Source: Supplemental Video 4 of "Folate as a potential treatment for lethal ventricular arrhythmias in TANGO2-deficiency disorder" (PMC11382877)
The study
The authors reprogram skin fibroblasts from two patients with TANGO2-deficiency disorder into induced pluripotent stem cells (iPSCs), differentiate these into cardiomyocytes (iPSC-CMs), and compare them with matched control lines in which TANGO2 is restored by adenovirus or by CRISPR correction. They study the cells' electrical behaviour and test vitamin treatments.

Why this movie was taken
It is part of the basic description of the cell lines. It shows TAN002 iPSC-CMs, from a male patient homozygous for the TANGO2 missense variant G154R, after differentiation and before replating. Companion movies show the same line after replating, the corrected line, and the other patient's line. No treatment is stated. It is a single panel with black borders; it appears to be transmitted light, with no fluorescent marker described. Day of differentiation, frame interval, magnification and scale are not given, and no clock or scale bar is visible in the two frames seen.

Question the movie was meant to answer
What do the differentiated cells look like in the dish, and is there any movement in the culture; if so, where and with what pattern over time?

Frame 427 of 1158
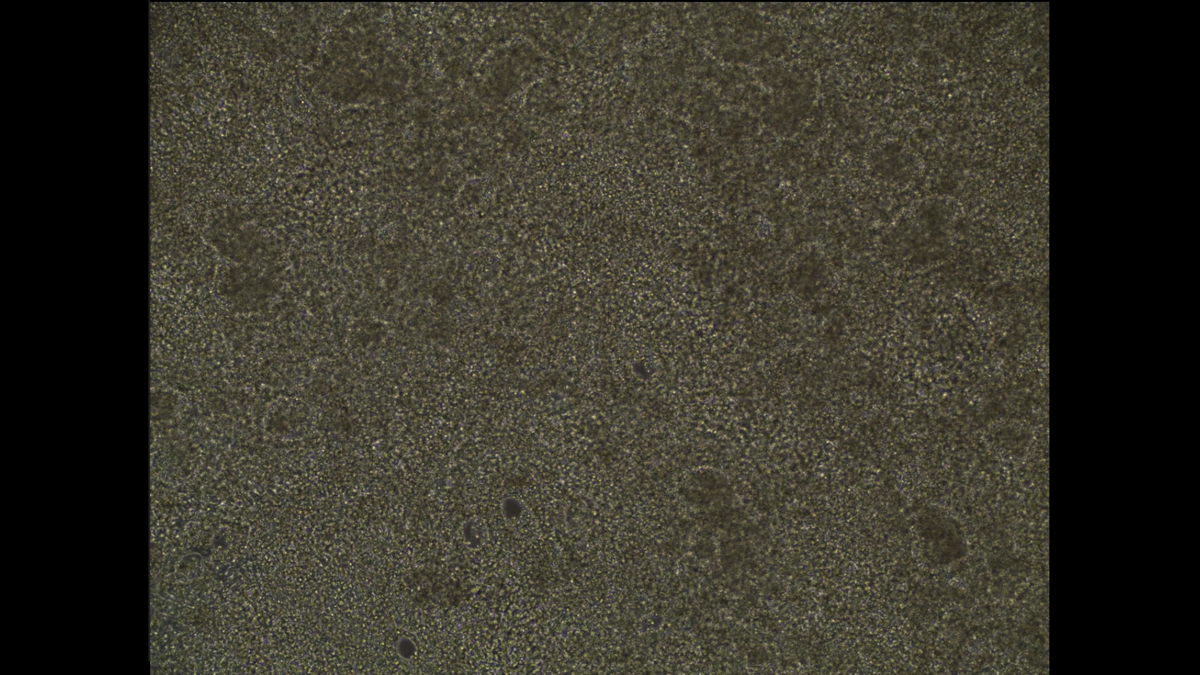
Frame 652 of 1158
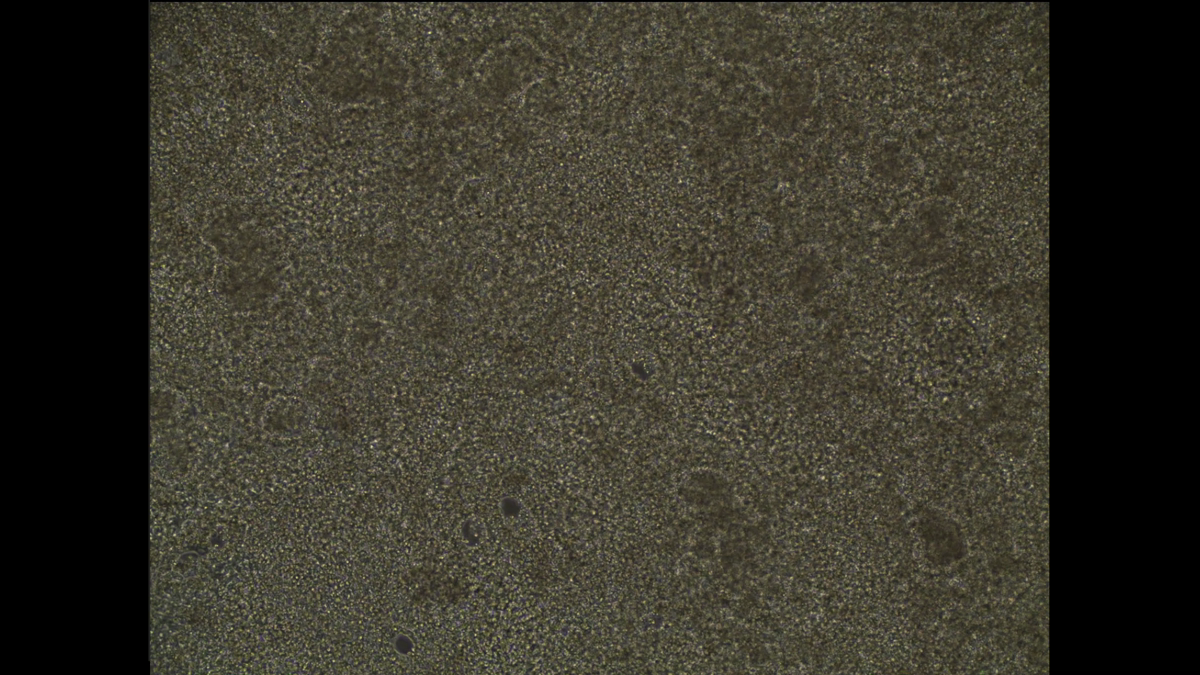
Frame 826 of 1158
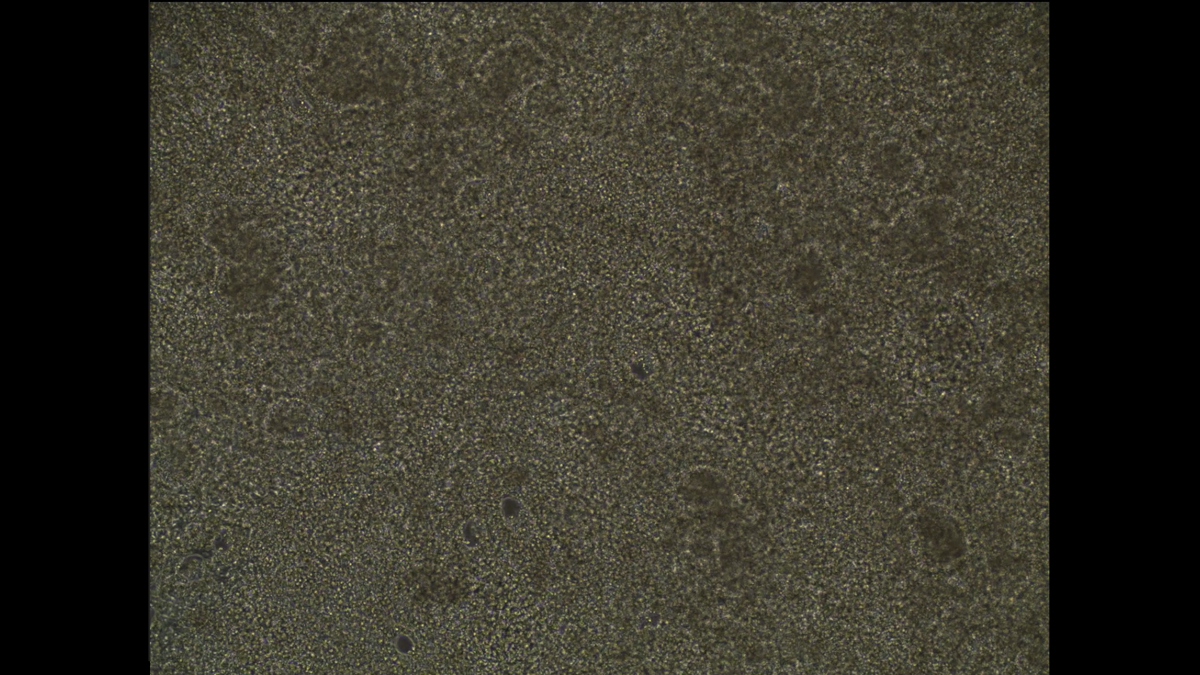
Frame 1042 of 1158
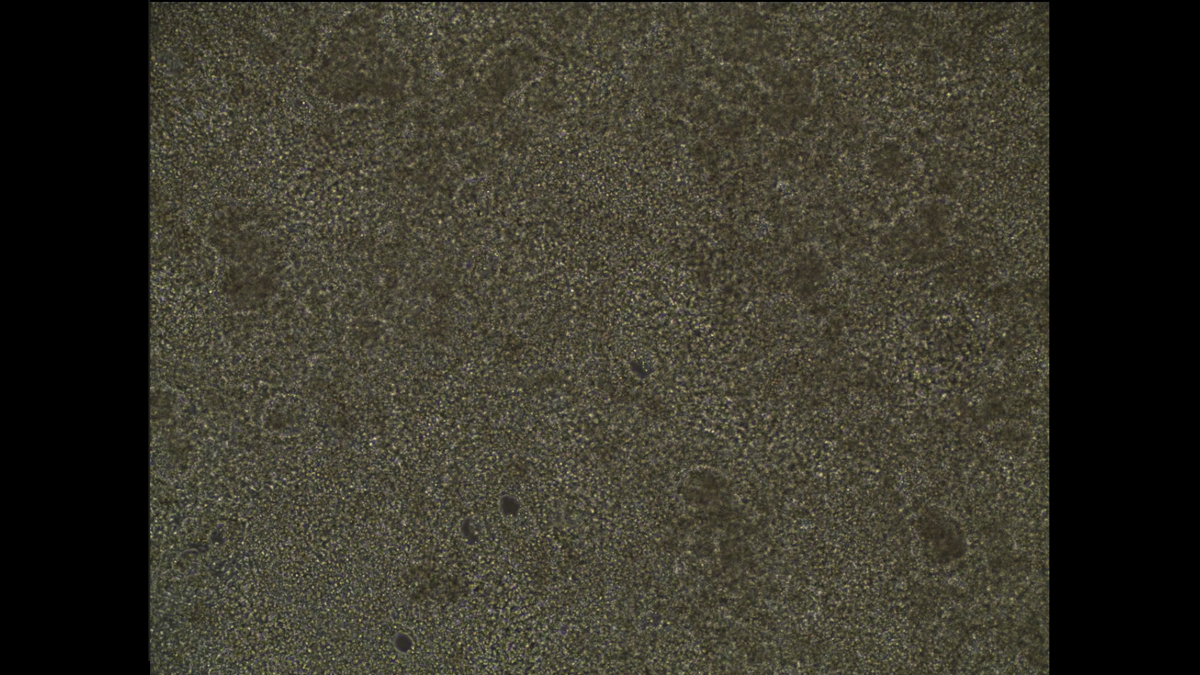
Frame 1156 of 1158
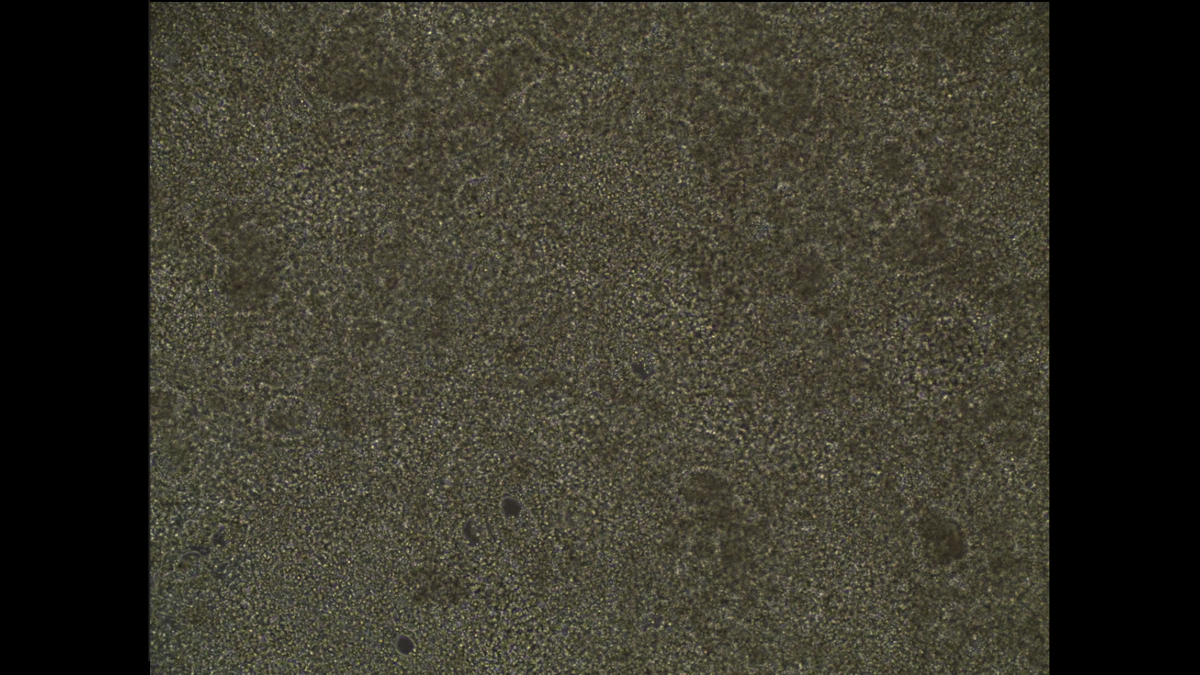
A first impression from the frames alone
A contraction takes most of a beat interval to cross the view, suggesting slow propagation. Notes: waves cross in about 35 frames while beats repeat every 36-50 frames. At the fast rate the lower right starts again while the upper left is still shortening. This ratio of crossing time to interval needs neither scale nor frame rate. Established: well-coupled iPSC-CM layers usually conduct at centimetres per second, so a field a few millimetres wide would be crossed in a small fraction of a beat at ordinary rates. Inference: either the field is large, or propagation is slow from weak gap-junction coupling, low sodium-channel availability, non-muscle cells or immaturity. Slow conduction would also favour the re-entry suspected early on.

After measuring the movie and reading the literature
Heartbeat waves cross patient heart-cell sheet slowly
In one dish of heart cells grown from a patient, each of 15 contractions counted swept across the view so slowly that the next beat was usually almost due, but one gene-corrected dish also showed slow waves, so the patient's mutation is not shown to be the cause.

What cannot be tested comes first: the movie has no scale, frame rate, culture day or voltage signal, and there is one dish per line. Velocity in mm/s and its cause are therefore inferences.

What is seen is clear. In the late part of the movie (frame 500 on), contraction enters at the lower right and travels to the upper left in 15 of 15 beats. The shortening peak took a median 35.9 frames to travel 826 pixels, while beats came a median 40 frames apart. The ratio was at least 0.79 in 13 of 14 beats, above 0.90 in 6 and above 1 in one. Strain and displacement gave agreeing maps, well above a time-shifted control. The first reader's observation is correct for this stretch and this axis.

It is not a display artefact. New pictures come only every six or seven frames, which blurs single beats, but contraction and relaxation are resolved and a pause identifies the same beat across the view. Before frame 430 waves run in another direction at similar speed, which a camera delay cannot do. Local shortening itself travels, so passive pulling alone is unlikely, though only voltage imaging could exclude it.

Cell sizes and the paper's beating rates suggest 1-2.5 mm/s, at most about 5. Without the frame rate, 35 mm/s over at most 2.5 mm would need about 750 beats per minute, so slow propagation is likely unless magnification is below 4x.

The other movies limit the meaning. The one corrected dish also carries slow waves, about 18-22 pixels per frame against 27-32, measured as an average and less uniform in direction. TAN016, also TANGO2-deficient, is faster at about 55, a ratio near 0.28. So the finding repeats in 1 of 4 movies opened, two of which moved too little to test. Slowness follows neither the mutation nor the culture stage in this small set.

Immature, unevenly coupled tissue is the best explanation; coupling, sodium current, non-muscle cells and cooling were not tested. One result went against poor excitability: crossing was not slower after short intervals.

The paper cites these videos only for contraction, and the figures and supplement text examined plot no propagation. The nearest opened paper reports about 35 mm/s at day 18, rising to 120. Slow early conduction is thus known; what is new is a lower inferred value in this dish. Re-entry was not demonstrated.

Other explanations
1. TANGO2 G154R slows conduction: ~6%. For: patient TAN002 had a Brugada pattern. Against: the one corrected dish is no faster; the paper reports no significant marker-gene difference between paired lines, SCN5A among the markers; TANGO2-deficient TAN016 is faster. With one dish each, a modest effect is not excluded.
2. Very large field with ordinary velocity: ~10%. Against: cell-like texture of ~6-8 px period in all three pre-replating movies and the rate-free bound; magnification is not stated.
3. Mostly mechanical lag with near-synchronous excitation: ~8%. Against: local shortening itself travels and the direction changes. Not excluded without voltage. Passive stretch does distort strain in the corrected movie.
4. Repeated frames, aliasing or readout artefact: ~2%. Against: resolved waveform, pause marker, direction change.
5. Cooling on the stage: possible contributor, untestable, not exclusive of the best explanation.

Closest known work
Nearest, PMC5339708 (opened passages): hESC-CM monolayers on electrode arrays, ~35 mm/s at day 18 rising to 120 mm/s at day 28. Same: slow early conduction. Differs: electrical, normal cells, about ten times faster than my inferred value. What is left as new: only the measured crossing-to-interval ratio in this TAN002 dish and slow waves in its corrected partner; the absolute gap is inferred.
PMC7210299 (opened passages): optical mapping of hiPSC-CM by day of differentiation; untransferred sheets conduct waves, cells transferred after day 20 show unstable fronts. Velocities are in a graph I did not view.
PMC4585316 (opened passages): mouse stem-cell cardiomyocyte strands 5.5 cm/s against 34.9 cm/s in primary cells.
PMC9299844 (opened passages): greater spread of contraction signals in cooled 2D sheets, attributed to slower conduction.
PMC11381919, PMC7642519 (abstract openings only): disease iPSC-CMs with slow conduction; reduced Cx43 or sodium current.
PMC13586264 (abstract opening only): label-free wavefront imaging.

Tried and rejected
Against or complicating my reading: TAN016 at ~55 px/frame, ratio ~0.28. The corrected movie has direction coherence only 0.70 (0.97 in its best quadrant) and 264 of 330 usable tiles; its strain phase gave 11 px/frame, which I set aside because passive stretch flips polarity. TAN016 strain coherence was low, 22% of tiles above 0.8. The strain plane fit had R2 0.73, with a few edge tiles at wrong-beat lags of -48 and -33. Slowing at short intervals, expected in poorly excitable tissue, was not found: crossing correlated the other way with preceding interval (rho 0.57, p 0.03, n=14), given little weight because sampling is coarse. Replated movies: motion ~0.1 px. Two TANGO2 searches found only the source paper on TANGO2 in these cells. Per-beat crossing was not counted in the corrected movie or the early regime.

